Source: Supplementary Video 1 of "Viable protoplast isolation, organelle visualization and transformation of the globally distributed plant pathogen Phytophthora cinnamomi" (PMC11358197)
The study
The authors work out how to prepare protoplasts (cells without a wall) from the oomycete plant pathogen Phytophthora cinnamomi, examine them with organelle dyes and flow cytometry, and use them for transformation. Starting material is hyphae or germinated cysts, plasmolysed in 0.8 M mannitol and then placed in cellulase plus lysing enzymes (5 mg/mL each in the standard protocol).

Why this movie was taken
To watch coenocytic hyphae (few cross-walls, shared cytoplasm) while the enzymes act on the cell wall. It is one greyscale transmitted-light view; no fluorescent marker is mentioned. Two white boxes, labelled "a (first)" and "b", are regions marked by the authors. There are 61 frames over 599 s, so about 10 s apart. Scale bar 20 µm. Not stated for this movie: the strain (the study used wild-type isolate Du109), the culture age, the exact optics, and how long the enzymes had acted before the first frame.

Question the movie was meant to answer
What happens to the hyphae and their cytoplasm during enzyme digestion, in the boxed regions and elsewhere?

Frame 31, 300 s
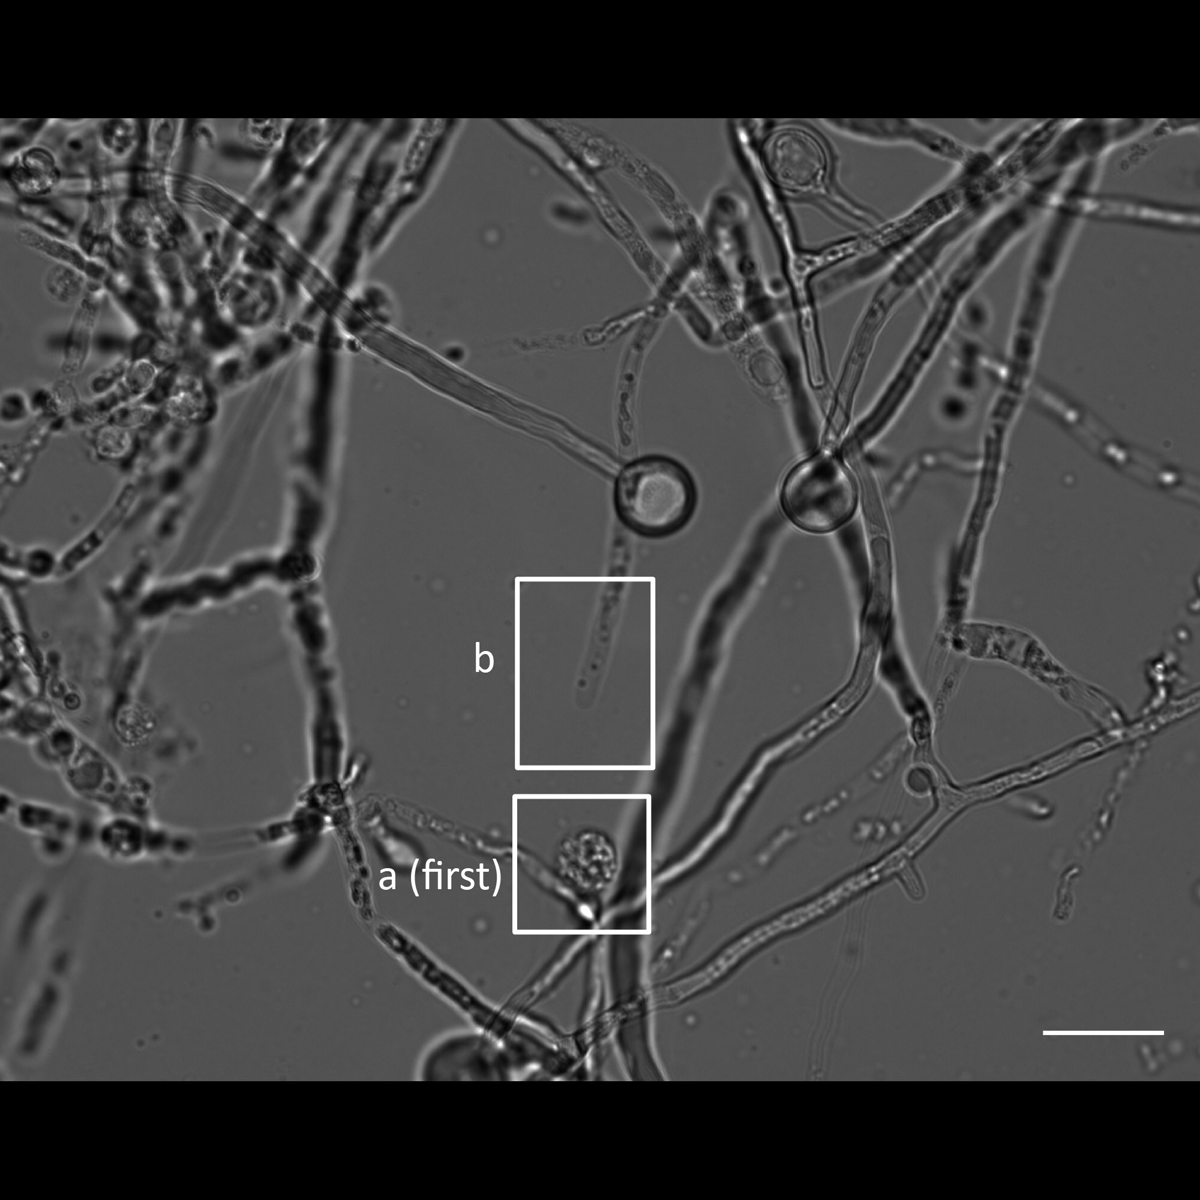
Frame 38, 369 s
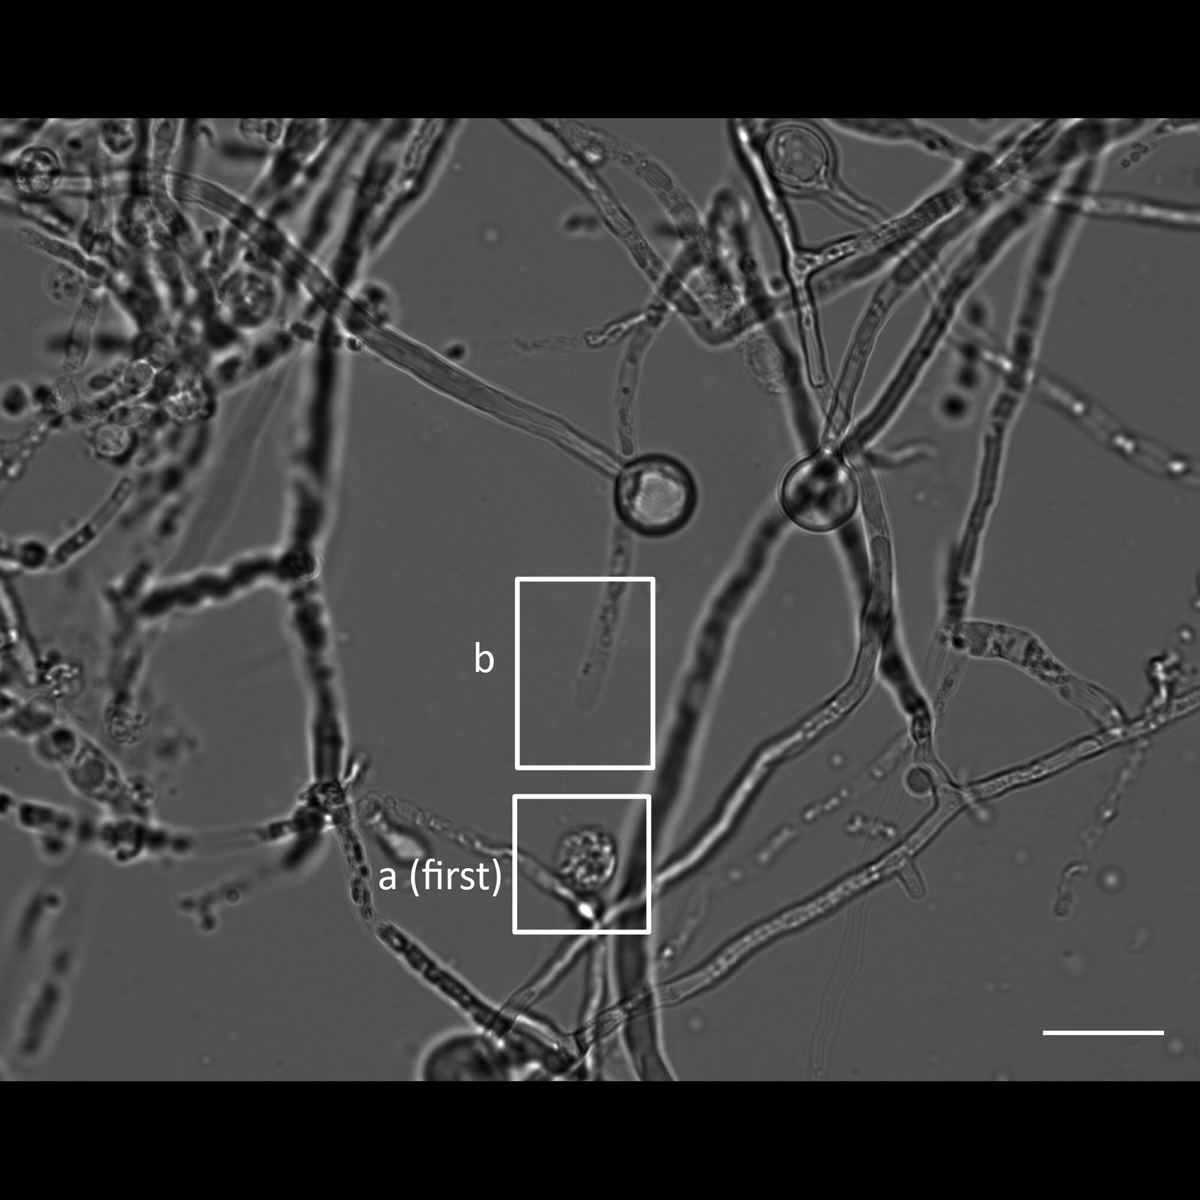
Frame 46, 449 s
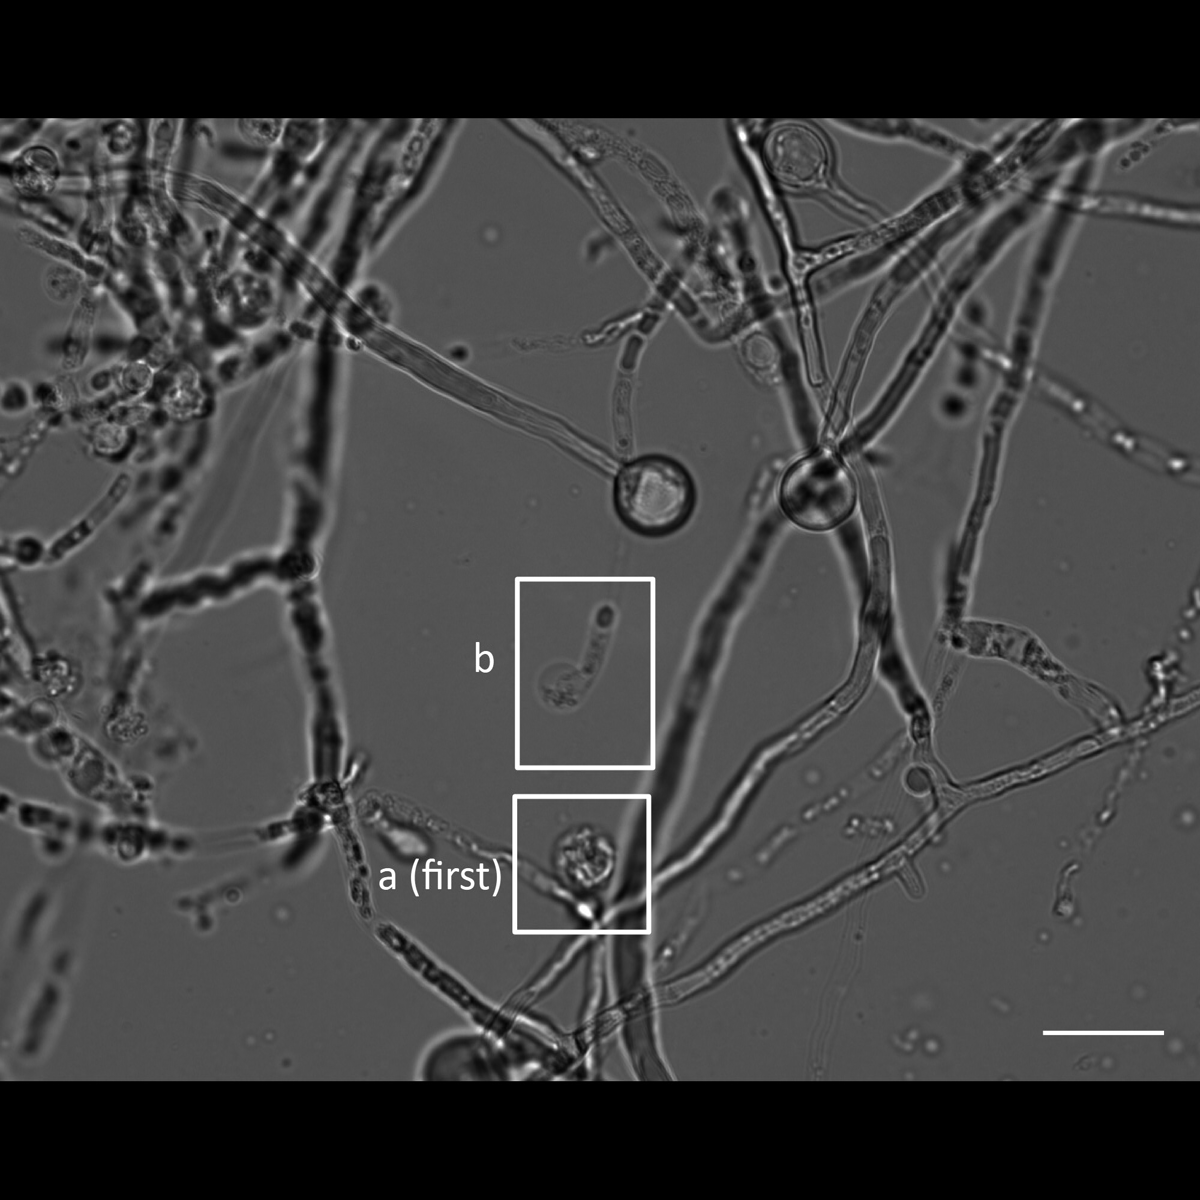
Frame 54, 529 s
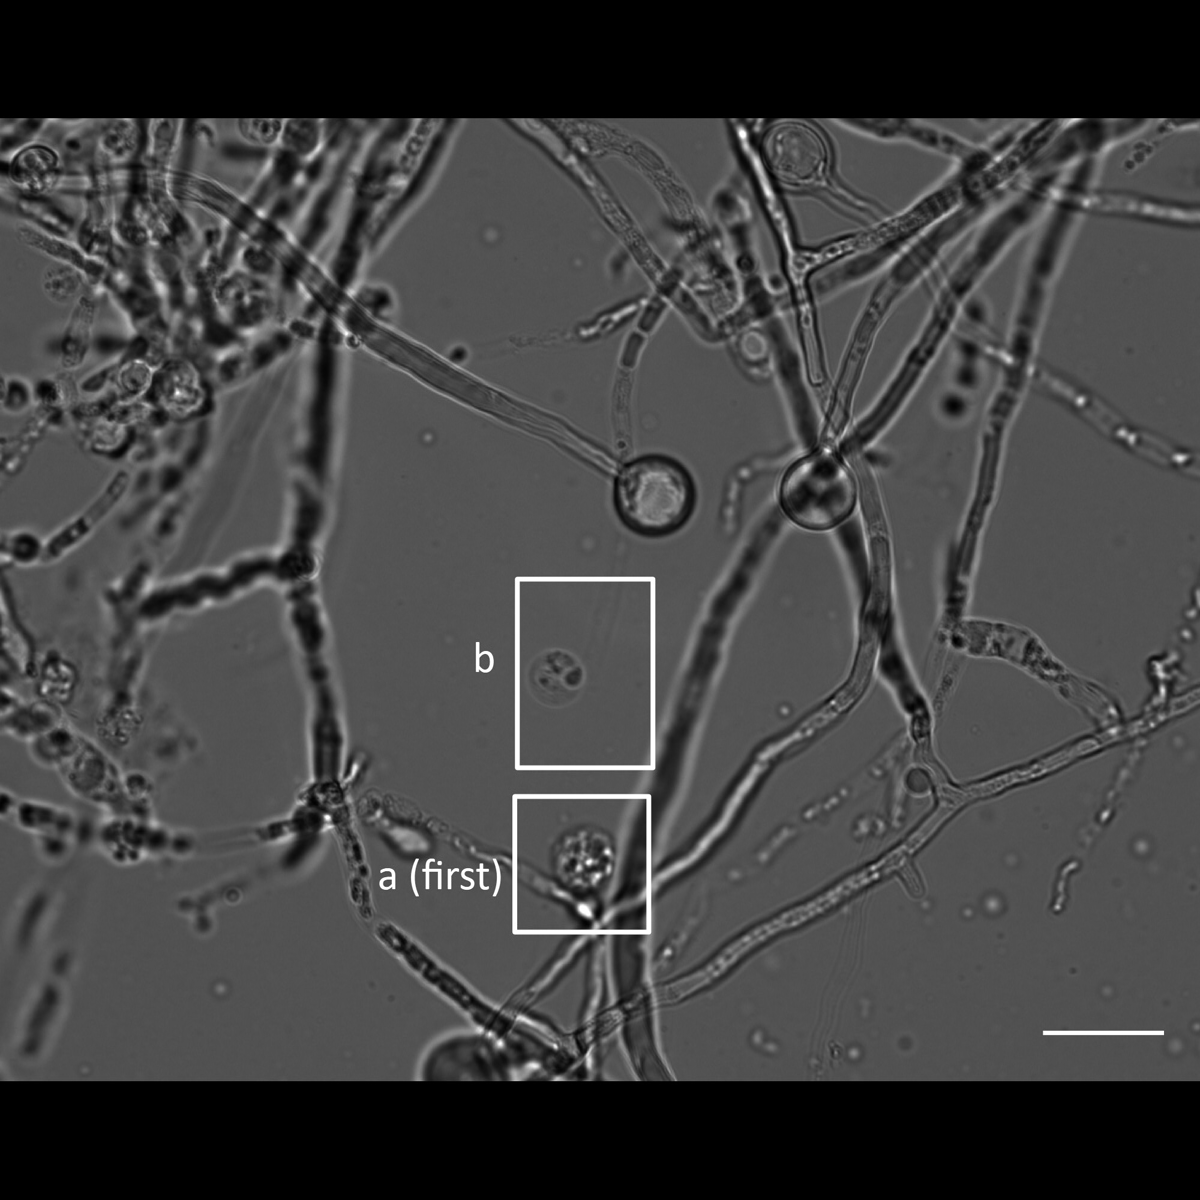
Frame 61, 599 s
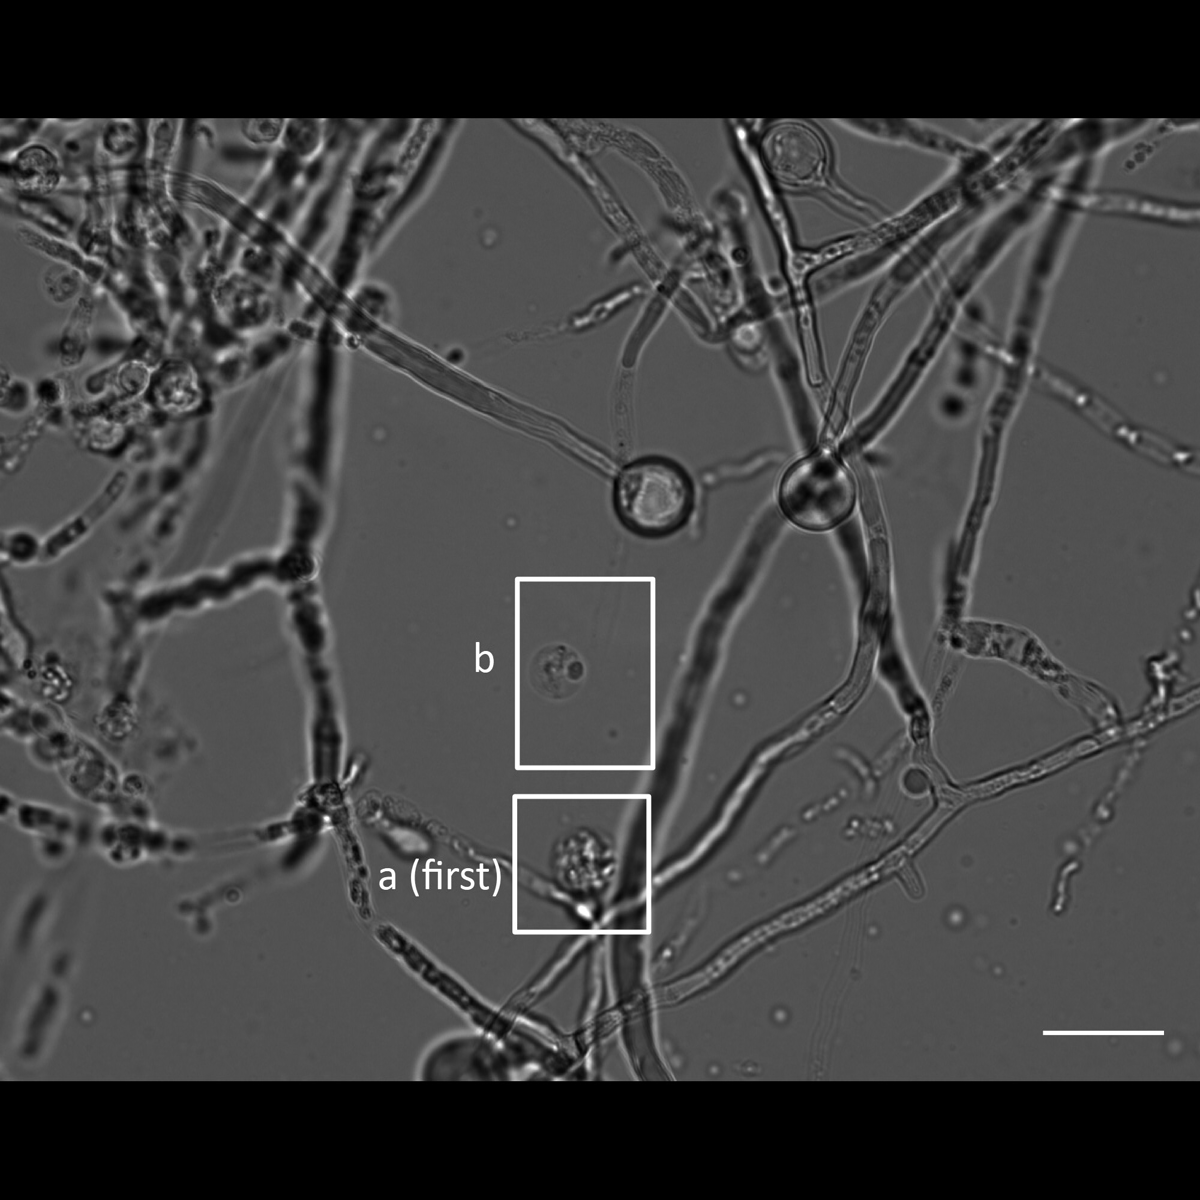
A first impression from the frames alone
Release itself cuts the shared cytoplasm into a unit. Seen: inclusions moved steadily along the hypha until about 399 s, one then jumped about 7 µm as the bulge opened, and at 419 s a new rear end stood just below the sphere with nearly empty tube behind it. Inference: rapid outflow stretched and pinched the column, so protoplast size may be set by where the column snaps rather than by pre-existing plasmolytic segments. That matters for nuclear number in a coenocyte. The sphere hides the exact break, so an earlier hidden constriction is possible.

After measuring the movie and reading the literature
Escaping cytoplasm separates from its neighbour, break hidden
In one hypha of a root-rot pathogen, an outflowing column of cytoplasm moved along with the cytoplasm behind it until it burst from the wall at about 409 s and was visibly separate by 429 s; whether it snapped then or had already been cut out of sight cannot be settled.

Nobody can say from this movie whether the cytoplasm in box b was still one column when it burst out: 12 µm of the hypha lie behind a sphere, frames are 10 s apart, and no membrane or nuclear dye was used. It is also a single event. The other release, in box a, was under way at the first frame.

What is seen is clear. Contents flowed down the hypha and passed behind the sphere, accelerating from about 0.9 to 4.9 px per 10 s above it and 1.2 to 3.6 below. At 409 s the bulge opened at the tip and both sides lurched forward, 26-31 px above and about 22-25 below. In the next interval they disagreed, 18-20 px near the sphere against 37-39. A tapered rear end stood below the sphere at 419 s, rounded up later, and travelled into the bulge, leaving empty tube. The upstream column shifted back 6-7 px, then nearly stopped. Stage motion was 1.3 px or less. The reader's 7 µm jump took two intervals, and the flow was not steady.

The proposed cause is rapid outflow stretching and pinching the column. The test I could run went against stretching before the break: up to 409 s the upstream part moved farther than the downstream part, and its displacement fell toward the sphere. It was pushing. Any stretch came only afterwards, in the hidden zone. Taper and backward shift still favour a break during release, about even odds; two columns cut earlier and pressed end to end come next, about one in three. A vacuole-like body at the broken end could mark a weak place.

The claim that the snap, rather than earlier segmentation, sets protoplast size must be narrowed further. Early frames show faint tube walls beyond b's blunt front, lining up with box a's fragment. The front of protoplast b therefore looks older than the release; only its rear may be new.

The paper's caption reports free-flowing cytoplasm of unknown drive and protoplast formation in both boxes, and its Discussion says partitioning is uninvestigated. Figures 2, 5, 6, 7 and 8 show intact hyphae or finished protoplasts, some without nuclei, none during release. The nearest paper opened, on laser-cut Phycomyces, records both bridged and separated hyphal protoplasts. What remains is one timed, two-sided record of a protoplast parting from its neighbour. Faster imaging with dyes and bleaching in an unobstructed hypha would decide.

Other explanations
1. Already cut under the sphere, the two columns touching and the rear one pushing the front one (about 35%). For: upstream faster than downstream and compression toward the sphere up to 409 s; segmentation is common in this field and box a was separate at 0 s. Against: tapered rear end and backward shift after parting, which simple contact does not predict.
2. A weak, vacuole-filled neck finished off by release (about 12%). For: a dark vacuole-like body at the broken end, and two cell-wide dark bodies with a clear gap upstream in frames 42-46. Fig. 8 labels a large vacuole in a protoplast. Against: none of these was in view at the break before frame 42; their identity is unproven.
3. Active septum or cytokinesis (under 3%): no cross-wall seen in the visible emptied tube; too fast.
4. Stage jump, refocus or splice: rejected; reference motion 1.3 px or less. A tile comparison showed change also elsewhere at frames 41-43, largest where debris may drift (cause not checked), so the claim rests on directed displacement, not on overall change.

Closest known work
Nearest: PMC10999429 (opened), plasmolysed Phycomyces hyphae cut by laser. Same: protoplast leaves through a local wall opening; some hyphal protoplasts were completely separated, others joined by a cytoplasmic bridge (release probability 0.36 and 0.44). Differs: fungus, laser, no parting during release in the passages read. What is left as new: the timed two-sided motion around one release in an oomycete.
PMC6775453 (opened): Phytophthora palmivora nuclei dragged by bulk flow; same flow in a coenocyte, but intact walls.
PMC5123018 (opened): wall-less Listeria divide by pearling; same physical family, but bacteria.
PMC11952662 (opened): Phytophthora agathidicida protoplasts; no release dynamics in the passages read.
PMC7238208, PMC4844282: openings only, plasmolysis in plants and moss.
Ten searches found no report of parting during release; older work, including Bartnicki-Garcia 1966, was not read, so novelty is limited by access.

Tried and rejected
Stretch test along the upstream column: came out as compression at 41-42 and no clear gradient at 42-43 or 43-44; patches near edges with low scores ignored. Volume balance: radii of 26-29 px and uncertain width gave 194-325 px of column, too loose to place the break; the fit at frame 61 failed. Neck seen through the sphere: too distorted. Frame-by-frame speed correlation (r = 0.86-0.92): dropped because residual jitter alternates in both. Wall recoil from tube width: diffraction halos. Tile-by-tile change as a control: also high elsewhere. Box a as replicate: already under way at 0 s.

